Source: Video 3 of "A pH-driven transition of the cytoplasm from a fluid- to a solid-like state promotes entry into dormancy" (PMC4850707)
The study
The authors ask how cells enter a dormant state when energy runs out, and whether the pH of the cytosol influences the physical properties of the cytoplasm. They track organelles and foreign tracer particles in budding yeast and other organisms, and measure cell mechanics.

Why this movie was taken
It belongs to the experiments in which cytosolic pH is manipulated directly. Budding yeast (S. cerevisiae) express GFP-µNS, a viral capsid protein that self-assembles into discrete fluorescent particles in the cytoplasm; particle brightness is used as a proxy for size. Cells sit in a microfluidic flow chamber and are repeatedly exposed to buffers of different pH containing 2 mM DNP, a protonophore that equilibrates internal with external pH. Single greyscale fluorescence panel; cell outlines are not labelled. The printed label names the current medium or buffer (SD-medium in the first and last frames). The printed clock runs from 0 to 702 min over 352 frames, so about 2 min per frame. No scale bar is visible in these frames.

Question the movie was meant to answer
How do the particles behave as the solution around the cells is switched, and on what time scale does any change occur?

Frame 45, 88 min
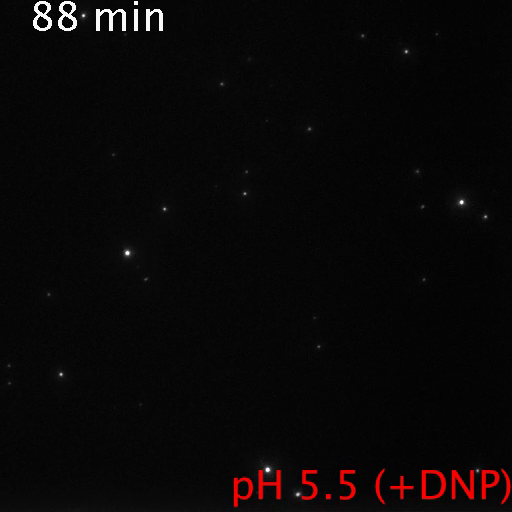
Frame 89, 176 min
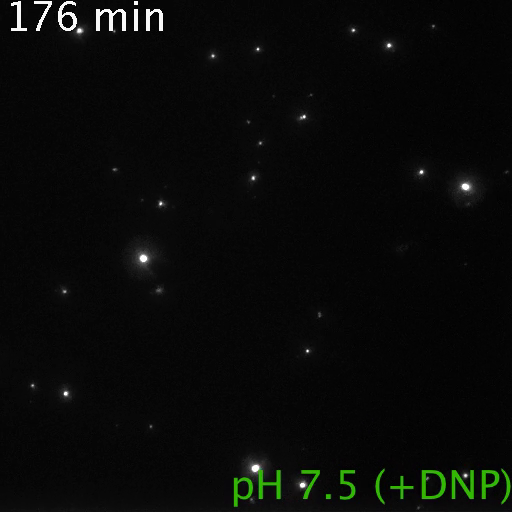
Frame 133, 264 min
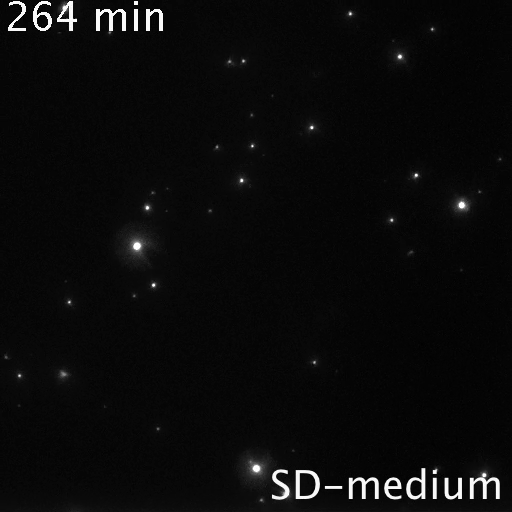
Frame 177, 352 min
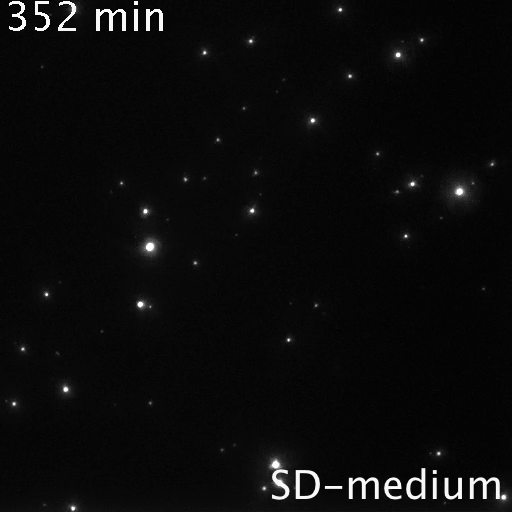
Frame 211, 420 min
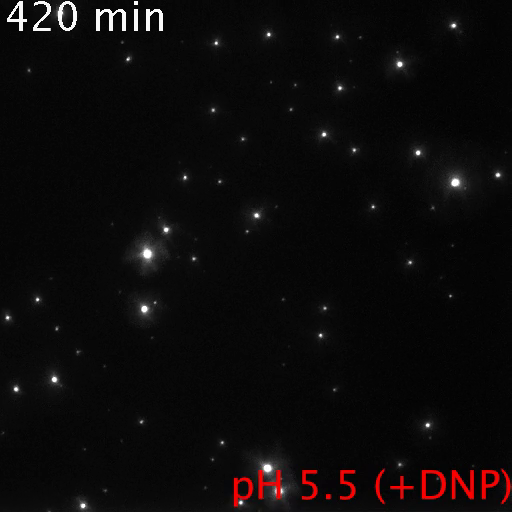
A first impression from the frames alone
Mechanical state lags the pH signal and is asymmetric: fast to arrest, slow to release fully. Foci dim or brighten together within one 2 min interval of a switch, but arrest takes about 6-12 min and full release tens of minutes, although movement restarts almost at once. GFP protonation is established to quench fluorescence, so brightness is a built-in pH readout in the same particle that reports mobility. Inference: material assembles after acid enters, part of it dissolves at once and part slowly, giving hysteresis. Alternatively pH keeps drifting upward where GFP no longer reports it, or some cells release late and only the average looks two-phased.

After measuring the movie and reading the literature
Yeast interior loosens slowly after acid is removed
In both of two acid episodes in one yeast movie, glowing tracer particles recovered their brightness (a rough guide to acidity) within two minutes of return to neutral buffer and began to move at once, but needed about half an hour or more to move as freely as before.

What cannot be decided comes first. These movies contain no independent pH, ATP or osmotically matched control and no slow pH ramps, so cause and true hysteresis are untested. The evidence is one field of one movie, with two cycles.

Yeast carrying EGFP tracer particles were acidified and neutralised twice. EGFP dims in acid, so each particle roughly reports acidity as well as its own freedom to move. In 2 of 2 acid switches brightness fell to about a third in one 2-min frame; in 2 of 2 neutral switches it rose three-fold in one frame, then stayed level within about 10%, measured on few unsaturated particles.

Movement followed more slowly. On acid the median step fell from about 5.5 pixels to near its floor in 4-14 min. On neutral buffer it jumped from about 0.6 to 2.7 pixels within 4 min, then climbed slowly, regaining the pre-acid level at 30-38 min in cycle 1 and 48-58 min in cycle 2. The same detector sees full steps in bright fluid cells. Most linked particles were at an intermediate step (12 of 18; 29 of 35), although linking loses fast particles and cycle 1 was unusually spread.

"Fast to arrest, slow to release" needs narrowing. On a log scale release is faster than arrest at first and slower later, arrest has its own tail in cycle 1, and residual acidification may explain some of the arrest lag in cycle 2.

Could pH alone explain release? Brightness implies about pH 6.7 or above (inference from EGFP's pKa). The paper's steady-state mobility at pH 6.0 is about half that at 7.0, yet early squared step was about 15-20% of final. That argues against it, but compares different lags and cells. Slow energy recovery with DNP present is nearly as likely as slowly dissolving assemblies. The neutral buffer is also about 85 mOsm stronger; far larger sorbitol doses are needed for comparable slowing, and the reverse switch brings no gain. Video 8, released into medium without DNP, shows no slow phase at 10-min sampling: no support, too coarse to refute.

The source paper says reversal occurs on a similar time scale, citing this movie; Fig. 3 does not plot mobility against time. Nearest known: in germinating spores the same tracer's mobility lags pH over hours. What remains new is a 30-60 min lag in vegetative cells with imposed pH, in 2 of 2 cycles: a new case of a known kind, worth repeating with ratiometric pH, ATP and matched osmolality.

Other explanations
Shares sum to 100% with the 33% for assemblies.
1. Slow recovery of ATP, actin or motors after acid, DNP still present: about 30%, untested. For: the paper attributes lower mobility in DNP buffers to metabolism; ATP refills within ~30 min of glucose return in yeast (PMC4811765). Against: glucose present throughout.
2. pH still drifting upward where GFP cannot report it: about 20%. For: GFP saturation; cycle 2 brightness may rise 5-8%. Against: steady-state mobility against pH in Fig. 3A; pHluorin there plateaus within 10-20 min, but into medium rather than pH 7.5 + DNP and with 10-min sampling.
3. Osmotic upshift and volume recovery: about 12%. For: pH 7.4 buffer 381 mOsm, pH 5.5 buffer 297; ~7% shrinkage at pH 5.5. Against: 0.8 M sorbitol gives about a 6-fold MSD cut for small particles, far more solute; reverse step into SD brings no gain (6.24>5.61; 5.45>5.76 with overlapping intervals), and steps later fall to 5.06 and 4.61-4.87, for which I have no tested explanation (crowding of links is possible).
4. Unresponsive subset or tracking effect: about 5%. Against subset: 0 of 18 and 3 of 35 linked particles stayed below 1.5x. For: linking requires continuity and drops fast particles, the cycle 1 spread is wide, and steps show memory (rho 0.34 and 0.26 early, 0.22-0.23 late). The same detector at restored brightness records 5.4-6.2 px in fluid cells.
For ARREST alone: residual acidification (10% brightness fall over ~8 min in cycle 2) may explain part, so a mechanical lag behind pH is weaker there.

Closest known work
NEAREST, opened: PMC10118125. In germinating yeast spores GFP-uNS mobility recovery "is delayed compared to change of intracellular pH", over hours. Same: species, tracer, and the lag of mobility behind pH on leaving an acidic rigid state. Different: a developmental programme with pH changing on its own; it cites the source paper for effects within a few minutes in vegetative cells. What is left as new: a lag of 30-60 min in vegetative cells with externally imposed pH, with a quick partial step, in 2 of 2 cycles of one movie.
PMC6857596, opened: starved fission yeast regain droplet mobility over about an hour after glucose, some cells staying frozen. Same: slow, heterogeneous release. Different: nutrient return, pH not imposed.
PMC4811765, opened: reversible starvation confinement; ATP refill within ~30 min. No mobility lag behind pH in passages read.
PMC7358136, opened: eIF2B filaments dissolve in under 10 min after nutrients return; these particular filaments are poor candidates for the slow part.
PMC3835318: search hit only, not opened.

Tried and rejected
Field brightness (top 400 pixels) suggested a slow tail in acid; affected by saturation, linked particles give 3-10%. Release by particle size: no consistent order between cycles. Whole-cell shift: neighbour correlation 0.01 and 0.10 in early release (47 and 156 pairs), but the first interval has only 11 and 18 pairs. Video 8 tracking: first attempt picked up static noise, stricter repeat still gives zero steps in early SD frames, so it is qualitative only. Gcn3 filaments dissolving before uNS release in Video 8: panels appear to be separate recordings, not interpreted. Cycle 2 exponential fit: did not converge. Fully symmetric or simply "fast in, slow out" kinetics: neither fits, because log-scale release is faster early and slower late.

